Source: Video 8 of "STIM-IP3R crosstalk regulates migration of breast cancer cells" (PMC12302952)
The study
The authors use CRISPR to delete the endoplasmic reticulum calcium sensors STIM1 and STIM2, singly or together, in human breast cancer cell lines, and examine cell migration and calcium release through IP3 receptors.

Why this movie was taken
It is the double-knockout (STIM1 and STIM2 both deleted) recording in LM2-4, a highly metastatic lung derivative of MDA-MB-231; companion movies show wild type and single knockouts. Cells carry Cal-520 (grey, brighter when cytosolic calcium rises), EGTA to limit the spread of calcium between neighbouring release sites, and caged IP3. A 1 s pulse of 405 nm light frees the IP3 at 10 s (frame 500). The bath holds only 70 µM calcium to avoid store-operated entry. Single panel, TIRF microscopy (near the coverslip), 50 frames per second, about 70 s in all; field 53 by 44 µm (220 nm per pixel). The inset bar is a grey-level scale, 100 to 250, units not stated.

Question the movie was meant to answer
Does calcium change after IP3 is released in these cells, and if so when, where and with what spatial pattern?

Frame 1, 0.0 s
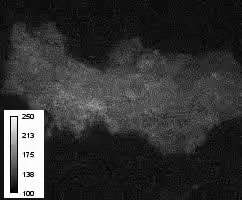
These LM2-4 breast cancer cells are at rest, nine to ten seconds before IP3 is uncaged, with cytosolic calcium apparently low. Cal-520 is dim, in the lower part of the grey scale, across a broad adherent footprint with lobed margins; no internal border shows whether this is one spread cell or several abutting ones.

Normally, the endoplasmic reticulum holds calcium that SERCA pumps load against a steep gradient. IP3 receptors sit in its membrane in clusters, some close to the plasma membrane, where TIRF can see them. IP3 and calcium together open them, and calcium from one channel recruits its neighbours, giving a brief local puff. Enough puffs can ignite a cell-wide wave, which EGTA here opposes by capturing calcium between clusters. STIM1 and STIM2 sense falling store calcium and open Orai channels for refilling. Both are deleted, and the low bath calcium further limits entry, so the pulse will ask whether the stores and IP3 receptors can still release calcium without the sensors.

A slightly brighter patch lies beside the concave lower margin. It could be local calcium, but closer adhesion or more dye in the evanescent field is as likely; one frame cannot tell, and it is no evidence of a puff.

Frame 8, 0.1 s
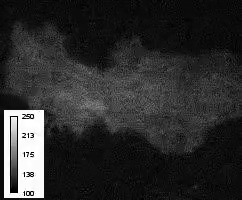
The cells are still at rest, with about ten seconds to go before IP3 is freed, and no calcium release is visible over this tenth of a second. Cal-520 falls by about a fifth across the whole footprint, including the brighter patch by the concave lower margin, while the lobed edges hold their shape. The cell-free background falls too, so this is a settling of illumination or video encoding rather than calcium clearance: pumps would have to lower calcium everywhere at once, and could not dim the glass outside the cell.

The patch keeps its place and broad outline as it dims along with its surroundings, which modestly favours a standing difference in adhesion or dye over a puff. The test is weak, because puffs in other cells can last a tenth of a second or more; a longer stretch of baseline is needed to settle it.

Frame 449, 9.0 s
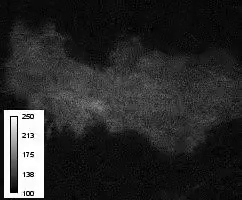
The cells stay mostly quiet through the baseline, but two brief local calcium rises show that a few release sites can open before IP3 is uncaged. Cal-520 brightens in a small spot in the central cytoplasm at 5.5 s and at the inner tip of the two-pointed lobe at 7.0 s; each spans about 3 µm and is gone within about 0.2 s, as a puff would be. Resting IP3 or a small leak of uncaged IP3 could explain them, although in resting HEK cells such local activity is negligible (PMC7253181). Elsewhere Cal-520 stays low and sinks by about 3%, more likely bleaching than falling calcium.

The brighter patch by the concave lower margin keeps its place and outline over nine seconds, whereas the two puffs vanish at once. That strengthens the case for closer adhesion, more dye or thicker cytoplasm there, although a steady local calcium elevation cannot be excluded from a single-wavelength dye.

So little activity is expected with little IP3 around, and says nothing yet about how full the stores are without STIM1 and STIM2.

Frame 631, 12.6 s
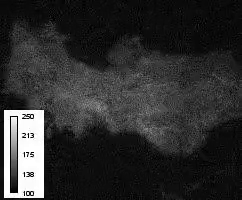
IP3 receptors respond on two scales after the uncaging pulse: calcium starts to climb across the whole footprint, and one site then releases a clear puff. Cal-520 steps up as the pulse begins at 10 s, partly from the pulse light itself, but 1 to 2 s after the light has ended it is still about 10% above baseline throughout the cell. The outlines hold and the cell-free background returns to its earlier level, so a cytosolic calcium rise is the likeliest reading. It has no visible front, so it is not a wave.

At 12.6 s Cal-520 flares along the near shoulder of the large lower lobe, about 60% above its local level and 6 µm across. It was absent 0.12 s earlier. That abrupt start fits a cluster of receptors opening together, with calcium from the first channel recruiting its neighbours; several adjacent clusters could explain the width.

Stores therefore probably hold releasable calcium without STIM1 and STIM2. Bath calcium is low and the entry sensors are missing, so entry is a weaker explanation.

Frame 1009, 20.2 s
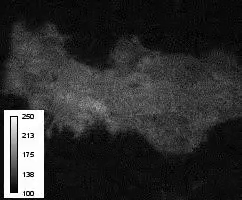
IP3 receptors are now firing puffs at several sites while calcium keeps rising across the whole cell. The shoulder puff of 12.6 s is over by the next moment examined, 0.12 s later, so it lasted a fraction of a second and ignited no wave. Further puffs follow: within the old patch by the concave margin at 12.8 s and, much more strongly, at 15.0 s, when Cal-520 there roughly doubles; in the two-pointed lobe at 14.3 s; near the upper margin on the far side of the rounded lobe at 14.5 s; and on the near shoulder again at 18.5 s. Each fades within about 0.3 s, as receptors close and EGTA, diffusion and pumps take up the calcium.

The repeat at the shoulder points to a fixed cluster. The old patch is still a standing bright feature, but it also contains an active release site.

Between puffs Cal-520 climbs smoothly to about 25% above baseline by 20.2 s, in every lobe. In HEK cells IP3 drives a similar diffuse release that individual puffs do not account for (PMC7253181); summed or deeper release could also contribute here.

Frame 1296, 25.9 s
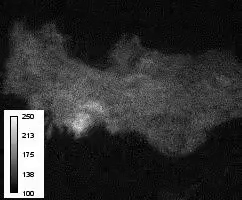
IP3 receptors release calcium in their strongest burst since the puff in the old patch at 15.0 s, on top of the continuing cell-wide rise. At 25.9 s Cal-520 roughly doubles in the small pointed lobe beside the concave margin, from no visible rise 0.12 s earlier. So fast a start, with the lobe's outline unchanged, fits a puff far better than a shift in adhesion or dye. The flare spans 4 to 5 µm, so one strong cluster or several neighbours may have opened, with EGTA limiting the spread.

It is one of about eleven clear puffs in under six seconds. Others include the central cytoplasm at 20.5 s, the near shoulder of the lower lobe at 22.7 s, and the far side of the rounded lobe at 23.3 s. The last two sites have fired before, so release recurs at anchored clusters.

Cal-520 is now about 35% above baseline across the footprint. Store release is the likeliest source of both signals, since STIM1 and STIM2 are gone and the bath holds little calcium; residual entry is not excluded.

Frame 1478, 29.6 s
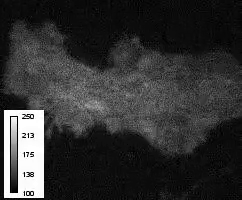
The pointed-lobe puff ends almost at once: the IP3 receptors there have probably closed, and the freed calcium has been lost to EGTA, diffusion and pumps. Cal-520 in that lobe is back to its surroundings 0.12 s after the peak, so the event lasted under about a quarter of a second. The quick return argues against a wave or sustained entry through that part of the membrane.

Release then moves to other sites. At 26.2 s Cal-520 rises in the old patch and on the near shoulder of the lower lobe together, about 12 µm apart with nothing bright between them, so chance overlap is more likely than spread. A tight puff follows at 28.2 s at the base of the two-pointed lobe. At 29.5 to 29.6 s the near shoulder brightens once more, well above the flicker, which makes it the most reliable fixed site so far.

The cell-wide rise continues beneath these events, to about 37% above baseline by 29 s, and still shows no travelling front.

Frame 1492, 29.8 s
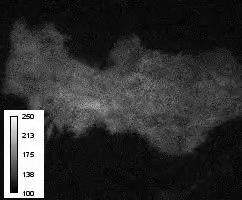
The puff on the near shoulder of the large lower lobe ends over these two tenths of a second, as its IP3 receptors probably close. Cal-520 there falls from a clear peak at 29.5 s to about a third of it at 29.6 s and to the surrounding level by 29.8 s, while the lobe's outline holds. A rise caught fading in steps at a site that has fired several times before is more likely release being taken up by EGTA, diffusion and pumps than flicker. Another site at the base of the two-pointed lobe fades over the same moments.

A weaker spot appears in the central cytoplasm beside the old patch at 29.8 s and may be a further puff, but it is faint and seen once. The pointed lobe stays quiet after its 25.9 s release.

The cell-wide level does not change visibly in so short a time. The interval shows how quickly a single release is cleared, but says nothing about whether the stores are running down without STIM1 and STIM2.

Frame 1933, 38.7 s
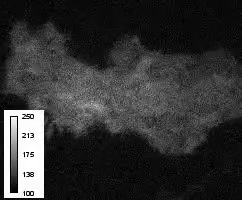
IP3 receptors fire at seven sites in just over a second, after which the cell-wide calcium rise levels off. Between 30.4 and 31.6 s Cal-520 flares in turn at the lower corner of the two-pointed lobe, between the rounded lobe and the far upper margin, in the cytoplasm above and beside the old patch, at the base of the two-pointed lobe, on the far side of the rounded lobe, and finally on the near shoulder of the lower lobe, with the pointed lobe joining weakly. The order jumps across the cell, so this is not a wave. Shared high IP3 and raised calcium could have brought many clusters close to threshold, or the crowding could be chance.

By about 32 s Cal-520 is some 46% above baseline in all lobes and then stays level, as expected if release and leak now balance pumping and buffering.

Puffs continue on this plateau, at the corner of the two-pointed lobe at 33.8 s and on the far side of the rounded lobe at 35.8 s. Enough IP3 and stored calcium remain for release without STIM1 and STIM2. The streak at the base of the rounded lobe at 38.7 s does not exceed flicker.

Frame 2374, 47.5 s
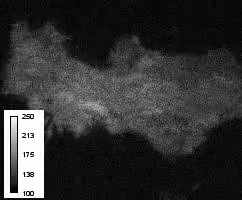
IP3 receptors are at their most active, with about eighteen clear puffs in nine seconds, while calcium across the cell stays on its plateau nearly half above baseline. Puffs continuing on a plateau differ from IP3-stimulated HEK cells, where they die out before the global peak as the stores partly empty (PMC7253181). The stores here may therefore not have emptied that far.

The activity has gathered in the part of the cell between the two-pointed lobe and the concave margin. The old patch flares at 39.5, 41.9 and 45.7 s, the lower corner of the two-pointed lobe fires repeatedly between 40.8 and 41.5 s, and new sites just inside the upper margin between the lobes fire at 40.6, 44.0 and 46.0 s. The 46.0 s puff, about 3 to 4 µm across, is gone within about 0.2 s, and the same spot fires again at 47.2 s.

The patch's puff at 45.7 s came a quarter of a second before the one 7 µm away, but nothing bright joined them. Coupling between the sites is possible; chance is enough at this rate. No wave follows.

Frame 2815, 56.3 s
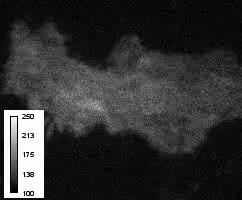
IP3 receptors keep releasing calcium at sites that have fired before, then fall quiet for the last two seconds of this stretch. Cal-520 flares on the near shoulder of the lower lobe at 48.0 s, on the far side of the rounded lobe at 49.0 and 53.9 s, at the lower corner of the two-pointed lobe at 53.0 s, and in the old patch at 52.2 s, one of the strongest puffs so far. Each lasts a few tenths of a second at most.

The far-side site had already fired at 14.5, 23.3, 31.0 and 35.8 s. Such return to the same spots favours anchored receptor clusters over noise, and suggests that the nearby store keeps or regains releasable calcium without STIM1 and STIM2, perhaps through SERCA recapture. In HEK cells too, puffs start at immobile sites (PMC5702060).

No clear puff follows from about 54 to 56.3 s, which could be IP3 breakdown, store depletion or chance. The cell-wide level falls only slightly, to about 45% above baseline, so diffuse calcium outlasts the pause in puffs. No wave follows.

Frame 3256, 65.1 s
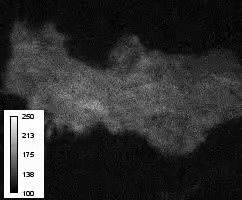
IP3 receptors resume firing, so the earlier pause did not mark the end of the response. After a faint puff near the old patch at 56.9 s, Cal-520 flares at the lower corner of the two-pointed lobe at 58.4 s, above the old patch at 59.2 s, on the far side of the rounded lobe at 60.4 s, and most often on the near shoulder of the lower lobe: at 58.8, 60.1, 60.7 and 61.7 s. The 60.7 s puff there spans about 4 µm and has faded 0.12 s later, while the margin holds its shape.

Four puffs in three seconds at a site that first fired at 12.6 s show a cluster that recovers within about a second and is still supplied with calcium 50 s after uncaging. Local recapture by SERCA could sustain that without STIM1 and STIM2; how much of the store remains is not shown.

The cell-wide level rises briefly to about 49% above baseline around 62 s, as the firing peaks, and settles again to about 45%. No clear puff and no wave follows to 65.1 s.

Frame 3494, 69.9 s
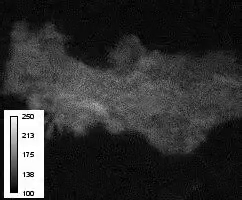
IP3 receptors are still releasing calcium locally as the recording ends, about 60 s after uncaging began. Cal-520 flares just above the old patch at 65.3 s, on the near shoulder of the lower lobe at 65.5 s, and between the concave margin and the lower lobe at 66.0 s; after a sparser spell, the pointed lobe and the far side of the rounded lobe brighten again at 68.8 to 68.9 s. About eight clear puffs in five seconds is a rate like that earlier in the response, so neither IP3 nor the stores can have run out.

The cell-wide calcium level has slipped only slightly, to about 43% above its value before uncaging, and the lobed margins hold. The old patch keeps its place and shape, as a standing feature with a release site inside it.

Overall, uncaged IP3 was followed by repeated, brief puffs at fixed sites and by a slow, lasting rise across the whole footprint, without a travelling wave. Neither STIM1 nor STIM2 therefore seems essential for either response, at least over a minute; one cell cannot show whether their loss changes frequency or size.

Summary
IP3 receptors release calcium stored in the endoplasmic reticulum, and calcium from one open channel recruits its neighbours while EGTA limits spread between clusters. Here STIM1 and STIM2, which normally trigger refilling, are deleted. Before uncaging Cal-520 stayed low, apart from one standing bright patch and two brief local rises at 5.5 and 7.0 s. From the pulse at 10 s calcium responded in two ways. Across the whole footprint Cal-520 climbed slowly, by about 25% at 20 s and 46% at 32 s, then held a plateau, still 43% up at 69.9 s. On top came about 80 clear puffs, the first at 12.6 s on the near shoulder of the lower lobe. Most lasted under a quarter of a second, spanned about 3 to 6 µm, and recurred at the same sites: the near shoulder, the far side of the rounded lobe, the old patch and the corner of the two-pointed lobe. Firing was densest at 30 to 31.6 s and from 39 to 47 s, and continued to the end. No wave travelled across the cell.

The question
Yes. Calcium changes after IP3 is released, both as local puffs and as a slow, nearly uniform cell-wide rise. Clear puffs went from 2 in the 10 s before the pulse to about 80 in the 60 s after, and the slow rise began with the pulse, so both are probably driven by IP3. A no-IP3 light control is missing, and a small focus shift or a light effect on the dye could add to the slow rise. Its similar size in all lobes, and the steady cell-free background, favour calcium. The puffs are the firmer evidence for release through receptor clusters. Companion recordings of LM2-4 wild type and both single knockouts also show puffs and a slow rise after the pulse. Both sensors are therefore dispensable for either response, but one cell each cannot rank the genotypes. Store content was not measured, and counts are lower bounds, since moments were compared every 0.12 s.

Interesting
1. Puffs persist on the plateau for more than 30 s. In HEK cells, even with EGTA loaded, they cease before the global peak through partial store depletion while diffuse release continues (PMC7253181). LM2-4 stores may therefore stay fuller despite losing both sensors. Confidence is high for the persistence, low for the cause. Test: record store calcium with a luminal sensor during the same protocol.

2. Release returns to fixed sites: about 80 puffs fell on about 26 sites, against about 54 for random placement, and the near shoulder alone fired about fourteen times. The sites lay no closer to the cell edge than random positions. Licensed, immobile receptors lie beside ER-plasma membrane junctions in other cells (PMC5686115), held by KRAP on actin (PMC8302619); such anchoring evidently need not depend on STIM1 or STIM2 here. Confidence is high for recurrence, moderate for anchoring. Test: image tagged IP3 receptors and KRAP with the puffs.

3. Puff width differs between sites: about 5 µm at the near shoulder and the far side of the rounded lobe, about 3 µm in the old patch. Thinner cytoplasm, more receptors or a deeper source could broaden a puff. Confidence is moderate for the difference, low for its cause. Test: add a calcium-insensitive volume dye and compare TIRF penetration depths.

